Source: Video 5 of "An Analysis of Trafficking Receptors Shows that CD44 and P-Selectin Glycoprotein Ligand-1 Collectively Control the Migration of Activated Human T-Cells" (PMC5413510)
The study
The authors examine which glycoproteins on activated human T-cells act as ligands for E-selectin, an adhesion molecule of inflamed endothelium. They use siRNA to reduce candidate ligands (CD44, PSGL-1/CD162, CD43), singly or combined, and test the cells under flow.

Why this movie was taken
It is one of a set of six flow-chamber movies (scrambled control and five knockdowns). By its number, this is the PSGL-1 (CD162) siRNA condition; no label in the frames confirms this. Primary human T-cells, activated in culture, bromelain-treated and transfected about 24 h earlier, are perfused in calcium-containing buffer over a confluent monolayer of CHO cells expressing E-selectin (CHO-E). Single transmitted-light view, no fluorescent marker. The protocol is 0.3 dyn/cm² for 2 min, then steps every 30 s from 1 to 5 dyn/cm². Recorded at 1 frame/s, displayed at 5 frames/s according to the paper; how the file's 409 frames map to real time is unsure. No clock or scale bar.

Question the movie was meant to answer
How do T-cells with reduced PSGL-1 behave on the E-selectin-expressing monolayer as shear stress changes?

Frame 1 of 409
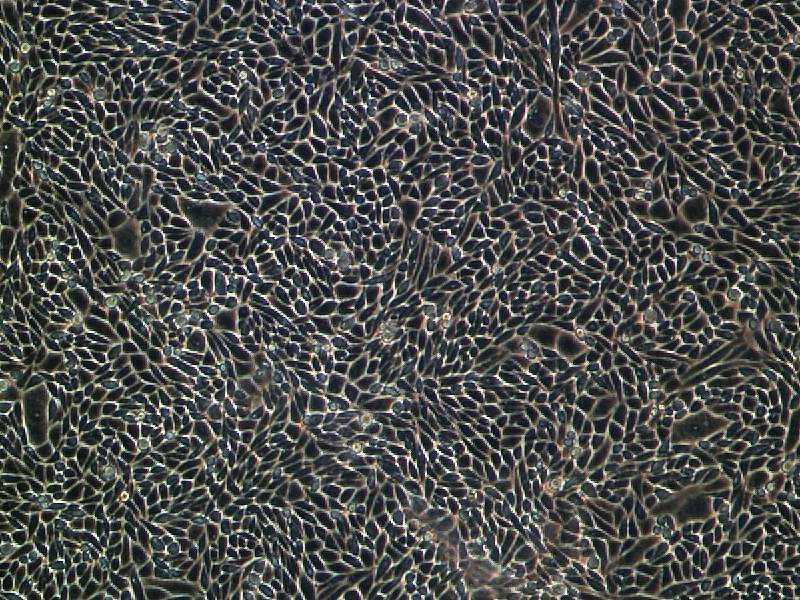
E-selectin on the CHO-E monolayer stands in here for inflamed endothelium, where it slows T-cells out of the blood. Its calcium-dependent lectin domain binds sialyl-Lewis-X-type sugars, which activated T-cells carry on PSGL-1, CD43 and CD44. These bonds form and break quickly, so a captured cell normally rolls, with new bonds forming at its front as flow peels off those at its rear. Bromelain probably served to strip existing surface ligand so that siRNA could limit its replacement, although on human neutrophils it trimmed only the tip of PSGL-1 and left recruitment to E-selectin intact (PMC3823987). If this is the PSGL-1 knockdown, as the movie's number suggests, the flow will test whether the remaining ligands can still capture T-cells at 0.3 dyn/cm² and hold them as drag rises to 5.

For now, the CHO-E cells form a continuous carpet, packed as polygons and spindles with phase-bright borders, so cells arriving almost anywhere would meet a cell surface. A few much larger, flatter cells are probably polyploid or spread CHO cells. Small round bodies are scattered over the carpet, singly and in small clusters. Some may be T-cells already settled or tethered, but rounded or dying CHO cells can look similar. One still frame cannot show rolling or even whether flow has begun; movement relative to the fixed monolayer will tell them apart.

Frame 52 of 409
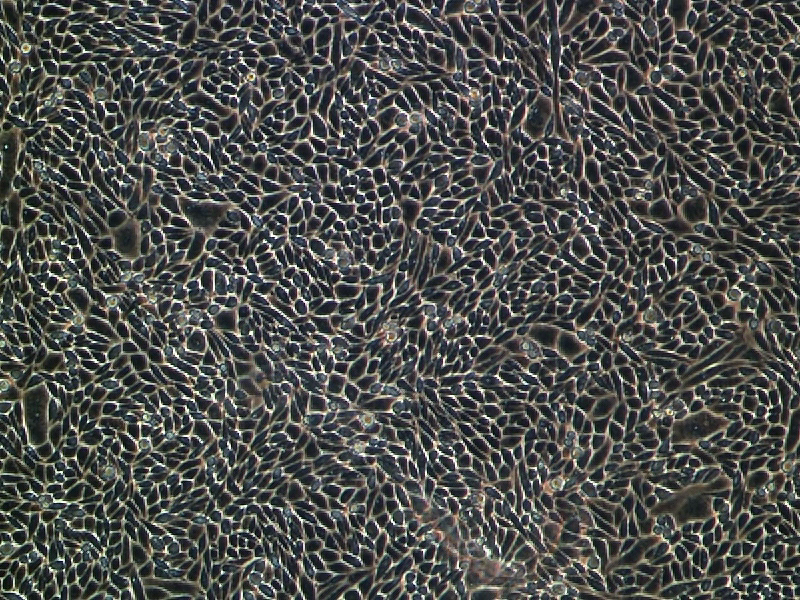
T-cells have not yet reached the E-selectin carpet: from about frame 5 to frame 52 no free cells stream past, none roll, and no captured population grows. Most of the round bodies noted earlier keep their places between the same CHO-E neighbours throughout. E-selectin bonds alone usually give rolling rather than firm arrest, so these fixed bodies are probably mostly rounded or loosely attached CHO cells, which weakens the earlier idea that they were T-cells.

A few small, bright bodies behave differently. Several, including one near the centre of the monolayer, are gone from their sites by frame 2, and another shifts slightly and then stays put. They were probably loose T-cells or debris swept off before the run proper.

The empty field therefore says nothing about PSGL-1: without cells in the stream, even a full set of ligands would capture none. Whether cell-free buffer is already flowing cannot be seen, and the 0.3 dyn/cm² capture period has probably not begun for these cells. The monolayer itself remains intact.

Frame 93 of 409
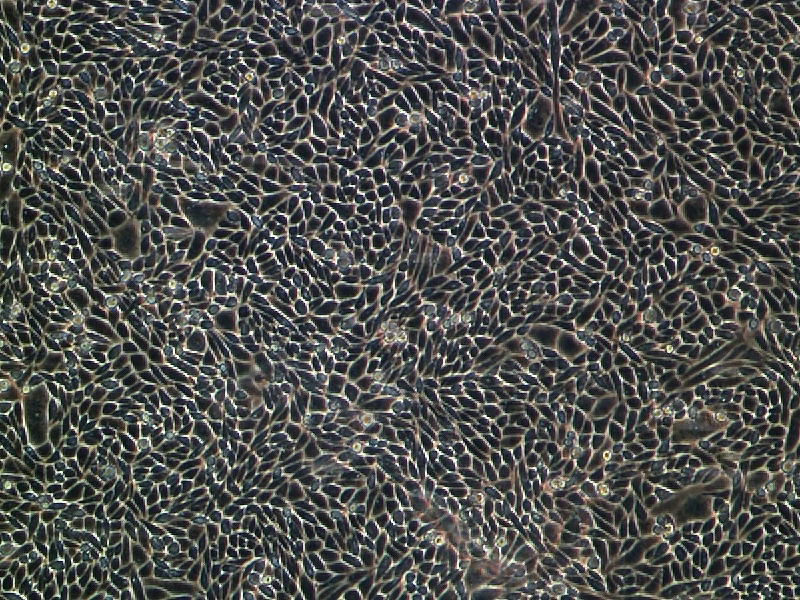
T-cells have now reached the E-selectin carpet and some are being captured. Free cells start to sweep across the field around frames 61 to 62. Their blur trails first span much of the monolayer and are shorter by frame 70, so the flow that brought them in probably settled to the slower capture rate. The first bright, round cells are held within a few frames: one is at the large flat downstream CHO-E cell by frame 66 and keeps that place. Captured cells then build up to a couple of dozen by frame 93. The earlier emptiness was therefore delayed arrival, not failed capture.

At least one cell, near the middle of the monolayer, stays at its site from frame 79 on. A few others creep downstream, by less than a cell diameter to about two, between frames 86 and 93. That fits very slow rolling, with selectin bonds breaking at the rear as others form ahead, though brief pauses would look similar.

If the knockdown worked, CD43, CD44 or residual PSGL-1 is probably enough for capture at what is likely 0.3 dyn/cm². Whether capture is less efficient needs the scrambled control.

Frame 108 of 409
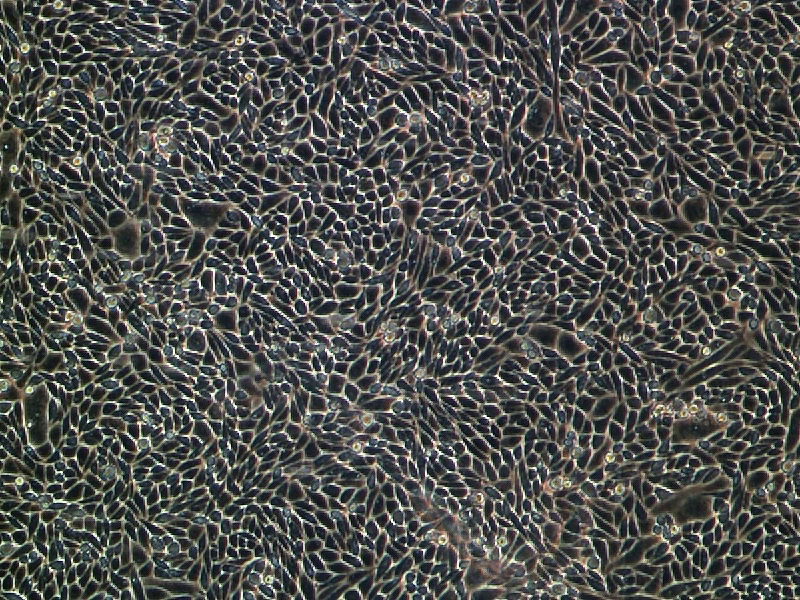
Captured T-cells are now clearly rolling on E-selectin, which strengthens the earlier, tentative reading of creep. Several round, bright cells move the same way past fixed CHO-E neighbours, as expected if drag pushes them while bonds keep reforming underneath. Speeds differ widely. One cell that appears near the middle of the monolayer by frame 98 covers a few cell diameters by frame 108, while many others advance about one diameter or less over the interval. Another slows almost to a stop from about frame 101, and at least one hardly moves at all.

This spread probably reflects uneven ligand on individual T-cells, including variable knockdown, or patchy E-selectin on the CHO-E cells. Bright cells beside a large flat cell look more crowded, perhaps from local capture or contact between T-cells.

No mass release is evident. If the knockdown worked, the remaining ligands can sustain slow rolling, probably still at 0.3 dyn/cm²; resistance to higher shear remains untested.

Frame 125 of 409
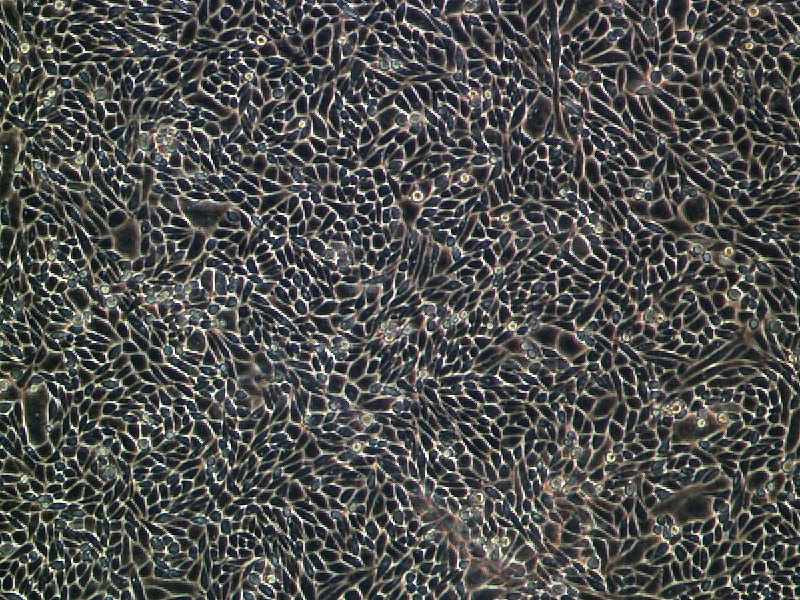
The captured T-cells keep rolling in one direction, and their motion now looks like two kinds of selectin rolling. The cell beside a small, dark CHO-E cell near the middle of the monolayer advances fairly evenly by one to two diameters, suggesting that enough bonds share the load for single ruptures to average out. Another, a little downstream, moves in spurts: it is quicker to about frame 112, slows through frame 121 and quickens again, covering about three diameters in all. It probably hangs on fewer bonds at a time, lurching when one fails before the next engages. Between them a third cell does not move measurably, so it may be held by dense local bonds or by another adhesion; it could also be a rounded CHO cell.

Capture and loss continue together: small round cells appear beside the central cluster from about frame 117, while some bright cells upstream are no longer at their earlier sites, having rolled on or detached. More cells are bound overall than at frame 108. The cells do not speed up together, so any step to 1 dyn/cm² has probably not come yet.

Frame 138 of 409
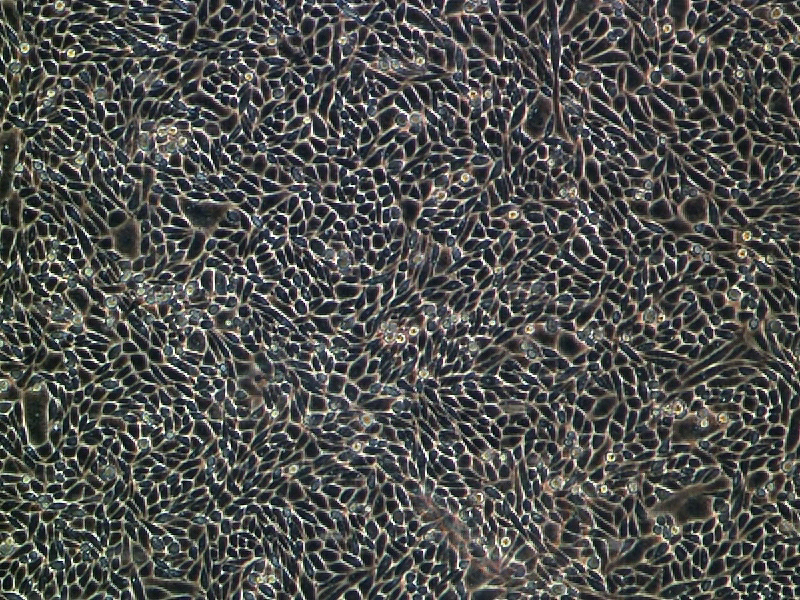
T-cells keep rolling on E-selectin, and several brake partway through the interval, which suggests that their bond number changes along the path. The cell that had been rolling evenly past the small dark CHO-E cell advances about two diameters, mostly by frame 131, then slows. Another covers more than a diameter, then nearly halts as it nears a large flat CHO-E cell. Denser E-selectin there or a ligand-rich patch turning into contact would explain this, but I am guessing. The cell that earlier lurched now creeps less than a diameter, so "jumpy" and "steady" look more like changing states than fixed cell types.

Capture still outpaces visible loss locally: more bright round cells sit in the central cluster and in one farther upstream, perhaps because settled cells slow or snag arrivals. One downstream cell speeds up around frame 129 and is lost from view after frame 131, either detached or carried on.

With no shared acceleration, these cells show no sign of a shear step. If PSGL-1 is depleted, the remaining ligands still support slow rolling.

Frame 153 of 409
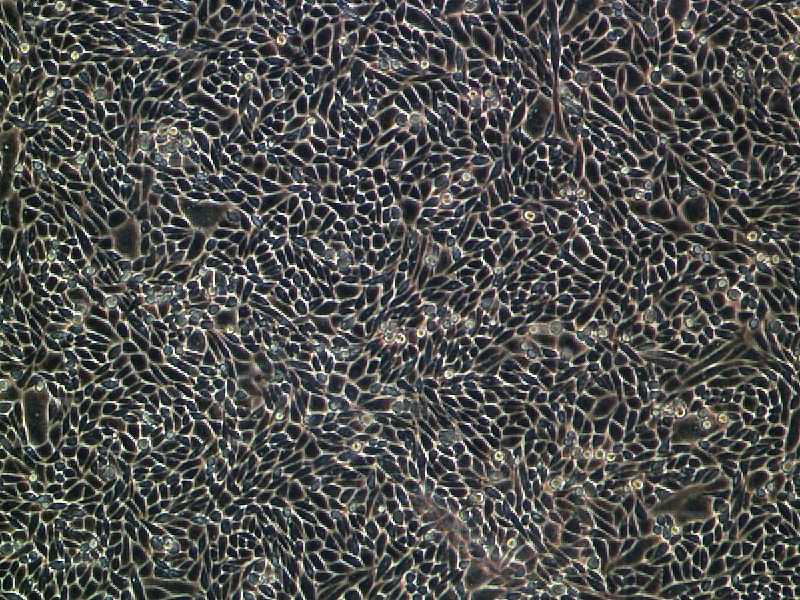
The rolling T-cells alternate between being held and slipping, each on its own schedule, which supports the idea that jumpy and steady rolling are changing states. The cell that passed the small dark CHO-E cell advances mostly by frame 143, then only creeps. A downstream cell covers about three diameters and also brakes, whereas one below the central cluster is held until frame 145, advances about two diameters by frame 151 and slows again. A step in flow would push them together, so local bond rupture and rebinding explain this better. The cell by the large flat CHO-E cell remains nearly stopped.

Arrivals continue. By frame 153 three bright cells lie in a row just upstream of a stationary one, where none was visible at frame 151. The held cell may have helped catch them, or they may be a passing file. In other leukocytes, such secondary capture often uses L-selectin binding PSGL-1, a route that should be weak if the knockdown worked.

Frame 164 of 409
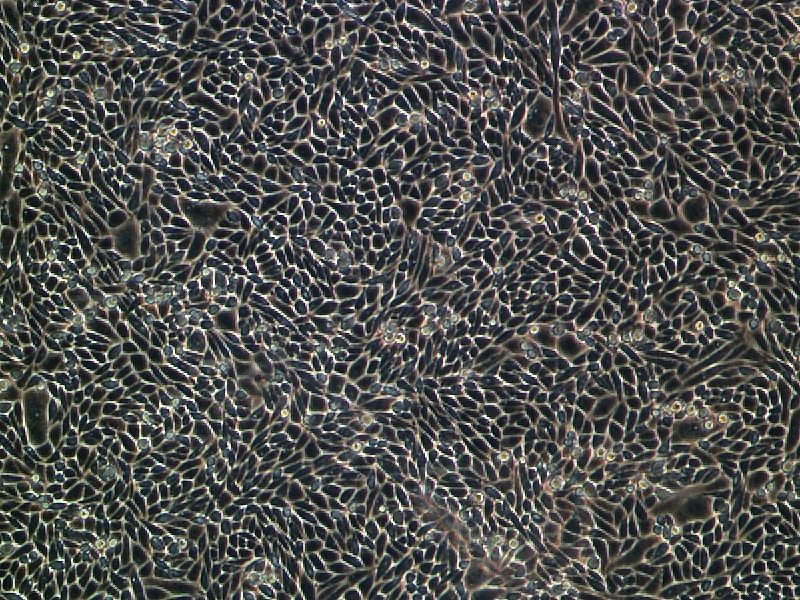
T-cells in the row that formed behind a stationary cell were briefly tethered, since at least two hold their places for several frames, which argues against a passing file. The tethers were weak, though: the row is lost one cell after another, starting from its upstream end, and by frame 159 only the one nearest the stationary cell remains. That order could mean each cell was sheltered by the one ahead, or simply that the innermost held more bonds; it does not show whether L-selectin and PSGL-1 were involved.

Elsewhere, T-cells still roll out of step. One downstream of the small dark CHO-E cell stays nearly held to frame 155, slides about one diameter by frame 160 and nearly two by frame 164; another farther downstream moves steadily, covering only about one diameter. Both fit local bond turnover better than a shared rise in drag.

Capture also continues: a bright cell appears by frame 159 downstream of the large flat CHO-E cell, then creeps. With no mass release, resistance to higher shear is still untested. If PSGL-1 is reduced, the remaining ligands support tethers ranging from brief to persistent.

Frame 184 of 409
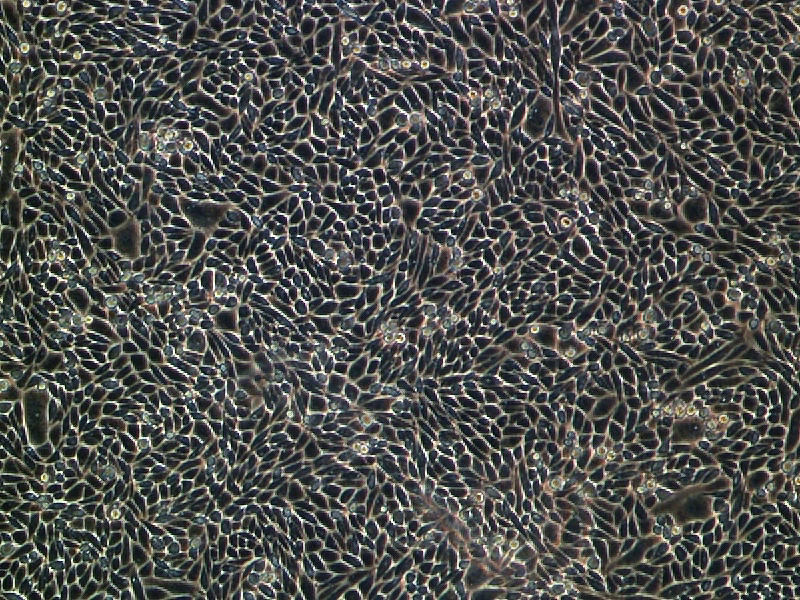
The T-cells show the full range of E-selectin tether lifetimes, from bonds that hold throughout to captures that fail within a few frames. The cell downstream of the small dark CHO-E cell barely creeps until frame 181, then slips about two diameters by frame 184, probably when a few load-bearing bonds give way together. Another cell just upstream of it creeps only about one diameter, and those by the large flat CHO-E cell mostly hold.

Some captures are fleeting: two bright cells appear farther downstream by frame 174, advance by frame 177 and are gone by frame 181, whether detached or carried on. New cells still arrive, but others, including a pair far upstream, have left their sites, so capture no longer clearly outpaces loss.

The late slip probably does reflect rising drag. By about frames 183 to 184 unbound cells begin to leave longer, thinner blur trails, a sign of faster flow, and two minutes have passed since T-cells arrived, which is when the step from 0.3 to 1 dyn/cm² is due if one frame is one second. Nearby bound cells do not all follow, so each cell's own bonds still decide who slips. If PSGL-1 is reduced, short tethers could reflect scarcer ligand, though the scrambled control is needed to tell.

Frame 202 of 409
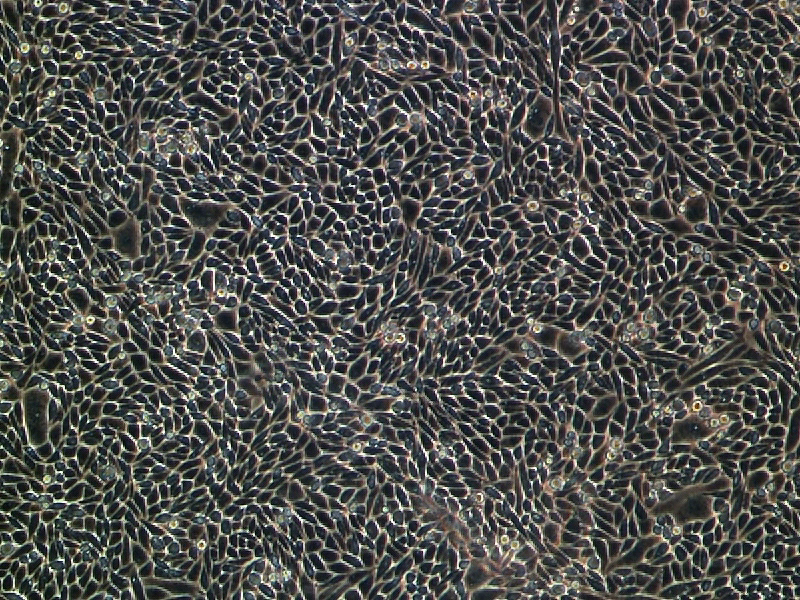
The T-cells now carry more drag, and their E-selectin tethers answer by rolling faster and, in places, failing. Unbound cells leave clearly longer blur trails than before frame 182, and the T-cells that roll do so roughly twice as fast as in the capture period, so this is probably the step to 1 dyn/cm². Between frames 187 and 190 the file of cells at the large flat CHO-E cell breaks up, and by frame 193 a short row upstream of it thins.

Other bonds hold. The cell that slipped just before frame 184 creeps about one diameter and is still at its site at frame 202, though dimmer, perhaps because it has settled lower between CHO-E cells. The cell farther upstream creeps until frame 199, then runs four to five diameters by frame 202. It is visible at each step of that run, so it rolled or slid along the surface instead of detaching and being caught again.

There is no mass release: a few bright cells remain at the large flat cell, a file far upstream keeps two, and some sites gain new cells. If PSGL-1 is reduced, the remaining ligands still hold most of the population through this step.

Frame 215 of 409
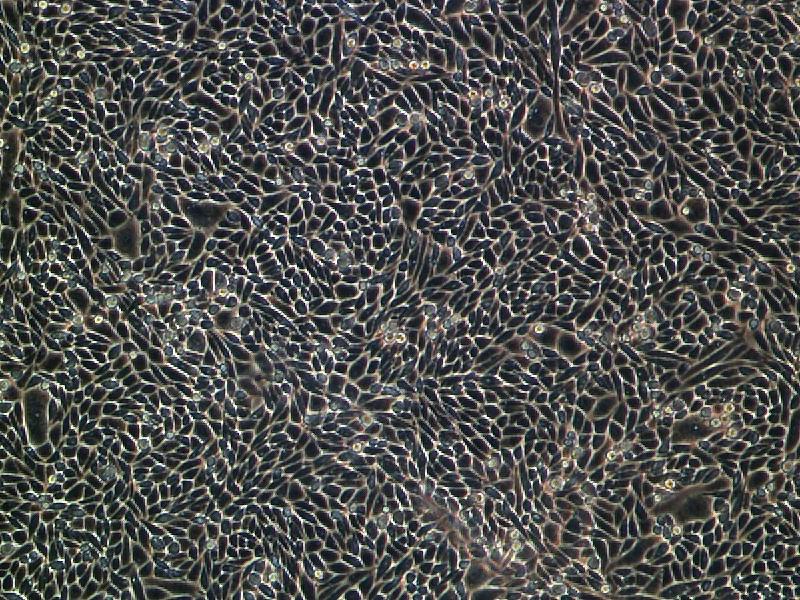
The T-cells meet a second rise in drag late in this interval, and several tethers slip around it. From about frame 210 unbound cells leave fainter, longer trails again, some 30 frames after the previous lengthening, as expected for the step to 2 dyn/cm². The T-cell that ran before frame 202 creeps only about half a diameter between frames 204 and 210, then appears to cover about three by frame 213. The one held just beyond it stays put until frame 213 and then slips about one diameter. Near a large flat CHO-E cell on the upstream side, another T-cell covers several diameters and then slows after about frame 209, before the step, as if it had gained bonds along its path.

Capture also continues. A row of bright cells spreads downstream from an upstream cluster and rolls slowly. One bright cell appears only at frame 204, probably a brief tether or a free cell passing by. Bright cells also remain at the large flat cell far downstream.

The response is modest and uneven, which fits selectin rolling in other leukocytes, where extra bonds can be recruited to buffer speed. If PSGL-1 is reduced, the remaining ligands keep supporting both capture and braking.

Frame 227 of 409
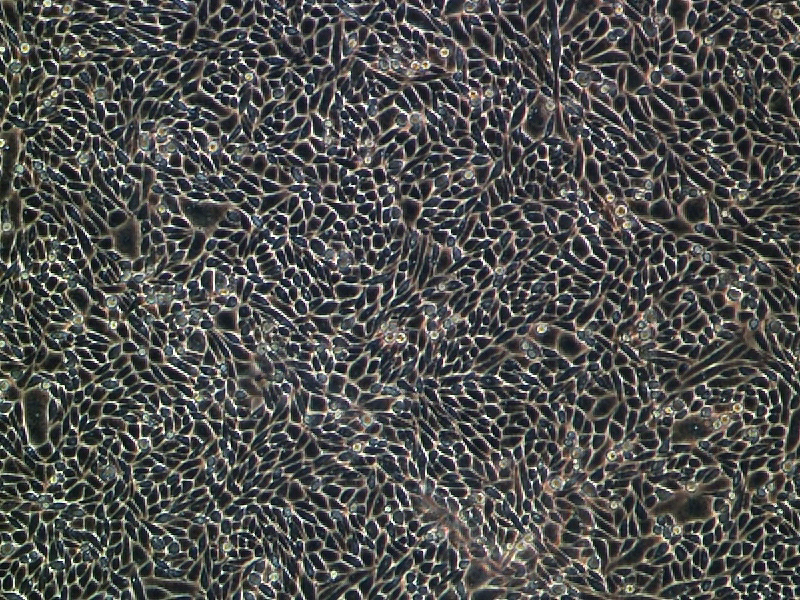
The T-cells keep switching between held, steadily rolling and slipping states, and at least one switch seems linked to the CHO-E surface beneath the cell. On one of the paired dark, flat CHO-E cells downstream of the centre, a T-cell holds to frame 218, lies two to three diameters on at frame 219, just past that cell's far edge, then creeps. Its last tethers probably failed on the flat surface and new ones caught it beyond. Patchy E-selectin or the uneven relief of cell borders could explain this.

Elsewhere, a bright cell first seen at frame 217 rolls steadily for about two diameters, then brakes around frame 223 as a second comes up behind it. Their closeness does not show that one captured the other.

Farther downstream, T-cells creep one to two diameters or barely move. Unbound cells keep the longer trails they gained near frame 210, so drag is probably still that of 2 dyn/cm², and more of the tracked T-cells are moving than in the capture period. There is no mass release. If PSGL-1 is reduced, the remaining ligands still support capture, rolling and recapture after a slip.

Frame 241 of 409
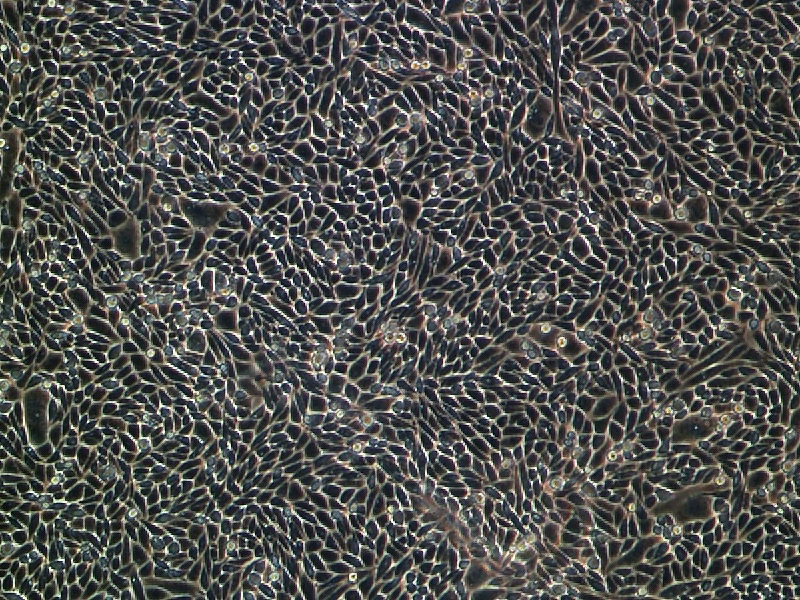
Three T-cells give way within frames 236 to 239, but the rest do not follow, so E-selectin bonds seem to be failing locally. At the group just upstream of the paired dark, flat CHO-E cells, one of three T-cells has left its site by frame 230. A second creeps until frame 236 and is about three diameters on at frame 237, on the first flat cell, where it pauses before moving on to the second by frame 241. Its neighbour also slips, and a steady roller farther upstream lurches about two diameters in the same window before braking. Brief extra drag or a passing cell could explain this timing; so could coincidence.

Meanwhile, a T-cell near the small dark CHO-E cell rolls fairly evenly for about four diameters, and one on another large flat cell barely moves. By frame 234 a second T-cell joins it there and creeps on about one diameter.

Unbound cells' trails do not change clearly here, so the drag is probably still that of 2 dyn/cm². If PSGL-1 is reduced, remaining ligands still allow new capture and recapture after slips.

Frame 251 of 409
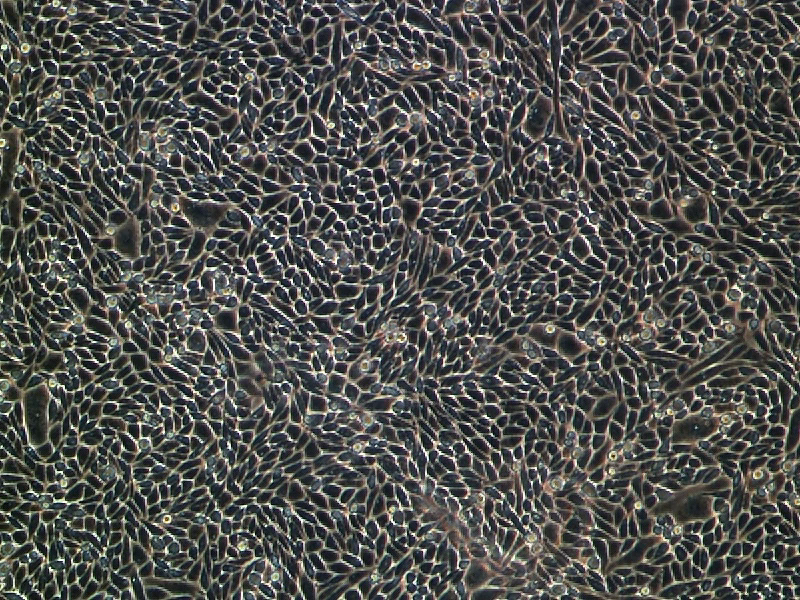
The T-cells meet a third rise in drag: from about frames 243 to 249 unbound cells smear into faint bands across much of the field, roughly 30 frames after the last change, as expected for 3 dyn/cm². Most of the bound cells stay attached. Of the two T-cells on the large flat cell downstream of the monolayer's centre, one creeps about half a diameter. The other speeds up, crosses the far edge by frame 248 and lies about two diameters farther on at frame 251. It can be followed throughout, so it rolls off the flat surface without being lost and caught again.

A T-cell upstream of the paired dark cells rolls evenly for about four diameters, as though many bonds share its load. The T-cell that had jumped to those dark cells before frame 239 is gone by frame 243, so its recapture was brief.

Short rows far upstream barely move, and bright cells still appear at new sites. Rollers as a group are little faster than before the change, so new bonds probably form quickly enough to offset much of the added drag. If PSGL-1 is reduced, the remaining ligands still sustain smooth rolling in some cells.

